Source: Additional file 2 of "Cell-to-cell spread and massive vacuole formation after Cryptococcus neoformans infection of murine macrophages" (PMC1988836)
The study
The authors use time-lapse imaging of murine macrophages that have ingested the encapsulated pathogenic yeast Cryptococcus neoformans (Cn), to learn how the yeast and its host cells behave after phagocytosis.

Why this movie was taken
It follows a field of infected macrophages for many hours. According to the methods, J774.16 macrophage-like cells, activated with IFN-γ and LPS, were given live Cn at 10 yeast per macrophage with the anti-capsular antibody 18B7 (50 µg/ml) as opsonin, left for 60 min, washed, and then imaged in fresh medium at 37°C. The Cn strain in this movie is not stated. It is a single greyscale panel with no fluorescent marker visible, taken with a 10× objective on an inverted microscope; no scale bar. Images were acquired every 4 min; the printed clock runs from 0 to 992 min over 125 frames, about 8 min per frame on average. Playback is 7 frames per second.

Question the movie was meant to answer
What happens to the ingested yeast and to the macrophages over the hours after phagocytosis, and does the appearance of the macrophages change?

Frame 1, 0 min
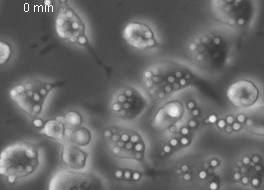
Macrophages have just finished a heavy meal of antibody-coated *Cryptococcus*, and the contest inside them is beginning. The antibody 18B7 binds the polysaccharide capsule, which otherwise resists uptake, so Fcγ receptors can grip the yeast and drive actin-powered engulfment. Each yeast should then sit in a phagosome that matures by fusing with lysosomes, while IFN-γ and LPS prime the host cell to make nitric oxide and other antimicrobial products. In other work, this yeast survives acidified phagosomes, buds inside them, sheds polysaccharide, and sometimes leaves by host lysis or by expulsion from a living cell. The movie can test which of these fates occur and what they cost the macrophage.

Many macrophages now carry several to more than ten small, round, refractile yeast. The yeast bodies often stay separated, probably by capsules that phase contrast does not show and by phagosome membranes. Most hosts still adhere, and several are spread or polarized with thin trailing processes, so the burden has not yet disabled them. Others are rounded and bright, and one cluster includes smooth spheres that could be swollen or dying cells, or large blebs. Without a membrane or viability marker, some yeast could be surface-bound, and death cannot be confirmed.

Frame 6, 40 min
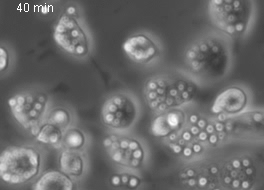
Infected macrophages are still crawling and reshaping, and their motility is carrying the yeast cargo about. Two groups of yeast, one lining the edge of a spread macrophage and the other in the tip of its elongated neighbour, meet by about 24 min and then form a single loose array with no visible border between hosts. The array holds roughly the sum of the two groups, so gathering explains it better than rapid budding. The hosts may have fused, as macrophages can, or their thin lamellae may simply overlap; phase contrast cannot separate these. The yeast keep their spacing even when gathered, as expected if capsules hold them apart.

Several other macrophages draw in trailing processes and become more compact, probably through actomyosin contraction. The rounded cell above the array pushes out a blunt protrusion by 40 min, so its roundness did not mean death. No lysis or clear expulsion is visible yet.

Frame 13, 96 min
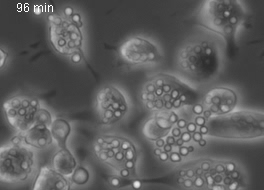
Macrophages keep remodelling their cortex, and the smooth spheres in the lower-left cluster turn out to be active. They swell, shrink and re-form between frames; one extends a bulge toward the cell below by 48 min, and by 96 min a narrow neck links them. This fits large blebs or rounded cells, probably driven by cortical contraction and internal pressure. It argues against inert corpses, though dying cells can bleb too.

The elongated macrophage draws into a sharply bounded, blunt-ended body beside the loose yeast array. That weakens my fusion idea: the array probably lies in a separate thin lamella, or was left behind or handed over.

In the upper-left macrophage, yeast now sit at or beyond the margin at both ends, so they may be in thin cytoplasm, surface-bound or leaving. A few small bodies beside larger yeast could be buds, but a focus shift at 96 min sharpens yeast outlines and makes counts unreliable. No clear lysis is visible.

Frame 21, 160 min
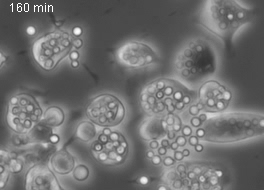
Some yeast are now clearly outside their host, and at least one seems to be budding there. The upper-left macrophage swings away from the yeast at its margin, leaving several beside it and a thin process stuck to the dish, while keeping a sharp border and many internal yeast. Its contraction and detachment probably shed them; whether they were expelled without lysis or had only been surface-bound remains open, because their exit was not seen. One carries a smaller body from 104 min that stays attached through the focus changes, which strengthens the budding reading.

Two central macrophages round up, the lower losing its trailing process. The upper opens a clear crescent beside its yeast, possibly a vacuole or a retracting cytoplasmic edge.

At the lower-left edge, a rounded macrophage abruptly loses its smooth outline between 128 and 136 min, leaving diffuse, granular material with yeast. This is the first candidate lysis, though sudden spreading or overlap could look similar. Nearby, the spheres' neck stretches into a thin tether.

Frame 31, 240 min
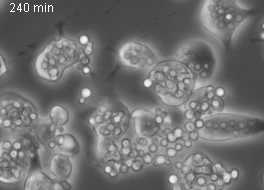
Loaded macrophages still crawl and spread, so their many yeast have not stopped the cytoskeleton, but one now seems to be losing its cargo. The large host above the loose array moves away between 200 and 216 min, taking its yeast toward the darker cell and rounding up there with a sharp border. The left macrophage pushes a broad, yeast-free lamella beyond its clustered cargo by 224 min.

The lower central macrophage is round and sharply bounded at 224 min. By 232 min its dome is smaller and several yeast protrude beyond its edge on the side facing the array; by 240 min the yeast form an exposed, still-tight cluster with a smooth, yeast-free margin of host beside them. That order fits expulsion of a shared phagosome, which in other work leaves both yeast and macrophage alive (PMC2670303). Lysis, or packing of the yeast into very thin cytoplasm, remains possible. Its upper neighbour loses its sharp edge by 240 min too.

At the suspected lysis site, a yeast-filled macrophage rounds up again from 168 min and is sharply bounded by 192 min. Sudden spreading and re-rounding is therefore likelier there than lysis, although a neighbour could have moved in.

One free yeast drifts between hosts uneaten and shows a small attached body by 240 min, perhaps a bud revealed by tumbling. The upper-left macrophage touches its marginal yeast without clearly engulfing them.

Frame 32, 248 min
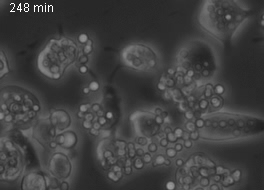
Three loaded neighbours have now lost their smooth outlines within about 24 minutes, which suggests expulsion of yeast rather than ordinary crawling. The large round host beside the darker cell goes within 8 minutes from a sharply bounded dome to an irregular, still-grouped cluster of yeast with no border. The frame is dimmer, but neighbouring macrophages keep their outlines, so dimming does not explain this. Lysis and rapid flattening are still possible here, because I see neither a clear emptied body nor a ghost, and the yeast have not scattered. The lower central macrophage, which changed by 240 min, keeps a smooth curved edge beside its exposed yeast, as a surviving, partly emptied host would.

The macrophage left of centre has changed as well: its yeast lie as a group at one side, while a dark, nearly yeast-free region extends toward the small oval macrophage. That region is probably its flattened body. Cytoskeletal flow may have pushed the cargo rearward, but without a clear membrane around the yeast I cannot say whether they are still inside.

The free yeast and its small companion shift together, strengthening the bud reading.

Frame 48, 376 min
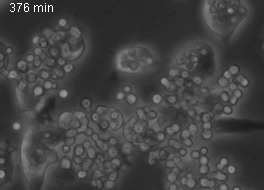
Loaded macrophages part from most of their yeast one after another while their own bodies stay bounded, which looks more like expulsion than lysis. The large host beside the darker cell shows again as a smooth, yeast-poor crescent beside its cluster by 256-264 min, which weakens lysis there. The left host loses its cargo between 272 and 280 min, the upper-left host between 296 and 304 min, and the right-hand oval host between about 312 and 328 min; each then appears as a smaller, smooth body beside a spreading cluster. The elongated macrophage loses its row of yeast more gradually, from 288 to 320 min, and becomes a dark, thin spindle with yeast at its blunt end. In other work the yeast leave by emptying of the phagosome from a living host (PMC2920849); yeast packed into very thin cytoplasm would look similar. The small oval and upper-right macrophages keep their cargo, so focus alone does not explain it.

The emptied upper-left host is changing again. By 368-376 min its cytoplasm forms a bright crescent against a pale, rounded compartment overlapped by yeast, probably the start of a large vacuole.

Yeast are more numerous and many form unequal pairs, suggesting budding as well as redistribution. Some lie inside wide, sharp-edged rings, possibly enlarged phagosomes or small rounded cells. At lower left, the rounded bodies merge into, or are overlain by, a broadly spread macrophage with few yeast.

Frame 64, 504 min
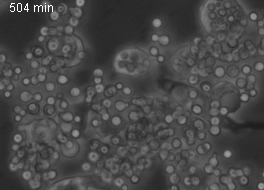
Yeast growth is now outpacing containment. Free-looking yeast fill the spaces between hosts, and many form unequal pairs that stay joined as they shift, so budding probably supplies much of the rise; release and drift from outside the field may add to it.

Two hosts that parted from their yeast are now swelling with vacuoles. In the upper-left macrophage, the pale compartment stands out by 440-456 min as a round cell with a crescent of cytoplasm and a few yeast in or above it. The right-hand oval host, a dark, smooth body since about 328 min, shows a ring by 424 min and by 488-504 min a large, pale sphere nested inside a crescent of cytoplasm. Fusion of phagosomes or endosomes plus water entry could make them; that expulsion sets this off is only a guess from the order of events. A smaller pale sphere at lower left could be a vacuole or a bleb.

Some macrophages still respond. At lower left, the broadly spread host resolves by 416 min into separate bodies, one a bright, rounded macrophage that later moves toward the edge of view, so overlapping cells now look likelier than a merger. The small oval macrophage stays bounded, while the dark, round compartments inside it become clearer. The darker cell is crowded with yeast by 464 min and loses its smooth dome by 504 min as yeast extend to the upper-right macrophage, whose pointed tip disappears. Spreading or lysis could explain this.

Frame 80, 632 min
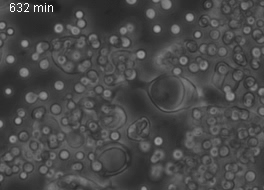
More macrophages are filling with giant fluid compartments, and one such host disappears. Beside the dark process below the small oval macrophage, a pale, smooth region sharpens and enlarges from about 544 min, until by 592 min it presses the cytoplasm into a thin rim or crescent. Another emerges at lower centre by 552 min and is larger by 632 min. Vacuoles therefore fit these bodies better than blebs.

The right-hand vacuolated host stays a smooth nested sphere to 576 min, looks smaller at 584 min, and by 592 min only yeast fill its place. Rupture would explain so quick a loss, but it could also have been displaced or covered. In the upper-left host, the compartment appears to surround yeast, and the crescent of cytoplasm shifts round one side before persisting to 624 min; by 632 min it is gone, although the round outline remains. Drainage, flattening or tilting could explain this. The upper-right macrophage loses its bright dome after 544 min, and the small oval one fades from 608 min into a faint, irregular outline by 632 min, suggesting collapse, though death is unproven. Neither shows a giant vacuole first.

Free yeast form teardrops, probably emerging buds; one mother-bud pair stays joined throughout, so separation can be slow.

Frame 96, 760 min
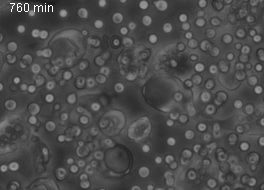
Vacuolation in the surviving hosts is dynamic, and a compartment can seem lost and then return. In the upper-left host, a pale compartment clears among the yeast by 656-672 min. By 696 min it presses bright cytoplasm into a cap, and by 736 min it nearly fills the cell, leaving a thin rim. Refilling after partial drainage would explain this, as would a vacuole that stayed intact while the host tilted or yeast lay over it; yeast polysaccharide could help hold the water. Either way, its return argues against lasting rupture when the crescent vanished at 632 min. By 760 min the cap is broad again, the compartment is less distinct and yeast overlap its lower edge, so it may be partly emptying or tilting.

The central vacuolated host draws in its pointed ends and rounds by 696-712 min, then becomes irregular by 760 min. Yeast shift across it and the lower vacuole, but could lie inside or above.

A granular macrophage with dark inclusions enters at the left edge by 736 min, so some hosts still move. Free yeast and joined pairs remain abundant, consistent with continued budding.

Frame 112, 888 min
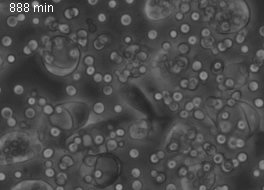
Vacuolated hosts are persisting rather than promptly bursting, and some still move. In the upper-left macrophage, the compartment is sharp again by 784 min, so the emptying I suggested at 760 min was at most temporary. Its cytoplasmic cap lies on one side until 800 min and as a crescent on the opposite side by 864-888 min, so the host has probably rotated, or the vacuole has shifted inside it. Yeast appear within the compartment from 824 min, though some may lie above it.

The central vacuolated host shifts toward the right-hand group, keeping its large compartment; crawling or passive displacement could explain this. Another vacuole appears in the pointed host at left by 800 min and sharpens by 848 min, pressing its cytoplasm aside, probably through membrane fusion and water entry.

Thin, dark macrophages repeatedly change shape near the centre, showing that motility survives. Large granular hosts also appear at the top from 824 min. The bright oval cell fades into a granular body, possibly dying. Free yeast and joined pairs remain abundant.

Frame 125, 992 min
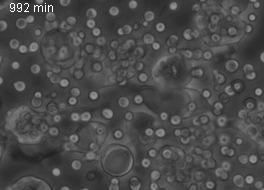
Vacuolation ends differently from host to host, and a large vacuole need not stop movement. The vacuole in the pointed host at left stays sharp to 920 min, fades by 944 min, and host and vacuole have no clear outline by 976 min. The compartment could have ruptured, drained or flattened as a granular macrophage moved in beside it; I see no burst. In contrast, the lower vacuolated host rounds into a smooth ring by 960-992 min, its cytoplasm a thin rim around an apparently yeast-free vacuole, so osmotic swelling remains likely there.

The large vacuolated host at right appears to travel toward the centre from 920 min, stretching to pointed ends by 992 min. Nearby yeast do not share that movement, which favours crawling over passive drift. The upper-left macrophage loses its cytoplasmic crescent by 976 min as yeast overlap it, perhaps by tilting or emptying again.

Granular macrophages keep moving among abundant free yeast and joined pairs: yeast growth has outpaced control, yet some hosts survive.

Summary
Macrophages took up antibody-coated *Cryptococcus*, but most did not contain it. Fcγ receptors drive uptake into phagosomes; in other work the yeast buds there, sheds polysaccharide and can be extruded with both cells surviving (PMC2670303). At 0 min many hosts held several to more than ten yeast and were still spread or polarized, and they kept crawling and rounding, so a heavy load did not stop the cytoskeleton. Yeast lay outside the upper-left host by 160 min, one apparently budding. Between about 232 and 328 min, loaded hosts parted from most of their cargo one after another, often within 8-16 min, and several reappeared as smaller, smooth bodies, suggesting expulsion. Two of these then formed giant vacuoles: the upper-left host by 368-376 min and the right-hand host by 424-504 min. Others vacuolated from about 544 min. Meanwhile joined pairs multiplied and free yeast filled the gaps. Some vacuoles faded or vanished, others lasted to 992 min, while granular macrophages still moved among abundant yeast.

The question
The movie answers partly. Macrophage appearance clearly changes: compact, yeast-filled cells at 0-160 min give way to smooth, yeast-poor bodies near 300 min and then to large vacuolated cells, with a thin-rimmed ring remaining at 992 min. Yeast clearly increase and increasingly lie outside hosts: a rough count about doubles by 560 min and then levels off in this field, though overlap hides many. Joined pairs support budding, while release and drift may contribute. Bounded hosts beside exposed clusters favour expulsion over lysis, but thin cytoplasm remains possible, and some later hosts may have lysed. Host death and intracellular replication are not proven without membrane or viability markers.

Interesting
1. Vacuoles differ between neighbours: one at lower centre looks yeast-free at 992 min, whereas the upper-left compartment seems to contain yeast. They could arise from separate endosomal and phagosomal routes. I am fairly sure of the vacuoles, less sure of their contents. Confocal imaging with LAMP1 and capsule labels, plus an acapsular strain, would test this.

2. Vacuolation followed cargo loss in the two hosts that could be followed, roughly 70 to 160 min later, whereas the small oval and upper-right hosts kept their yeast and later lost their form without a giant vacuole. Expulsion may leave damaged or excess phagosomal membrane that swells, or a heavy polysaccharide load may cause both. I am fairly sure of the order, unsure of the cause, and two hosts are few. Following many membrane-labelled hosts from expulsion onward would test this.

3. Free yeast often stay uneaten beside moving macrophages, with no clear re-engulfment seen. New buds may lack antibody, since it was washed away, or hosts may be exhausted. I am moderately sure of the observation, unsure of the cause. Adding 18B7 or fresh macrophages at about 500 min would distinguish these.

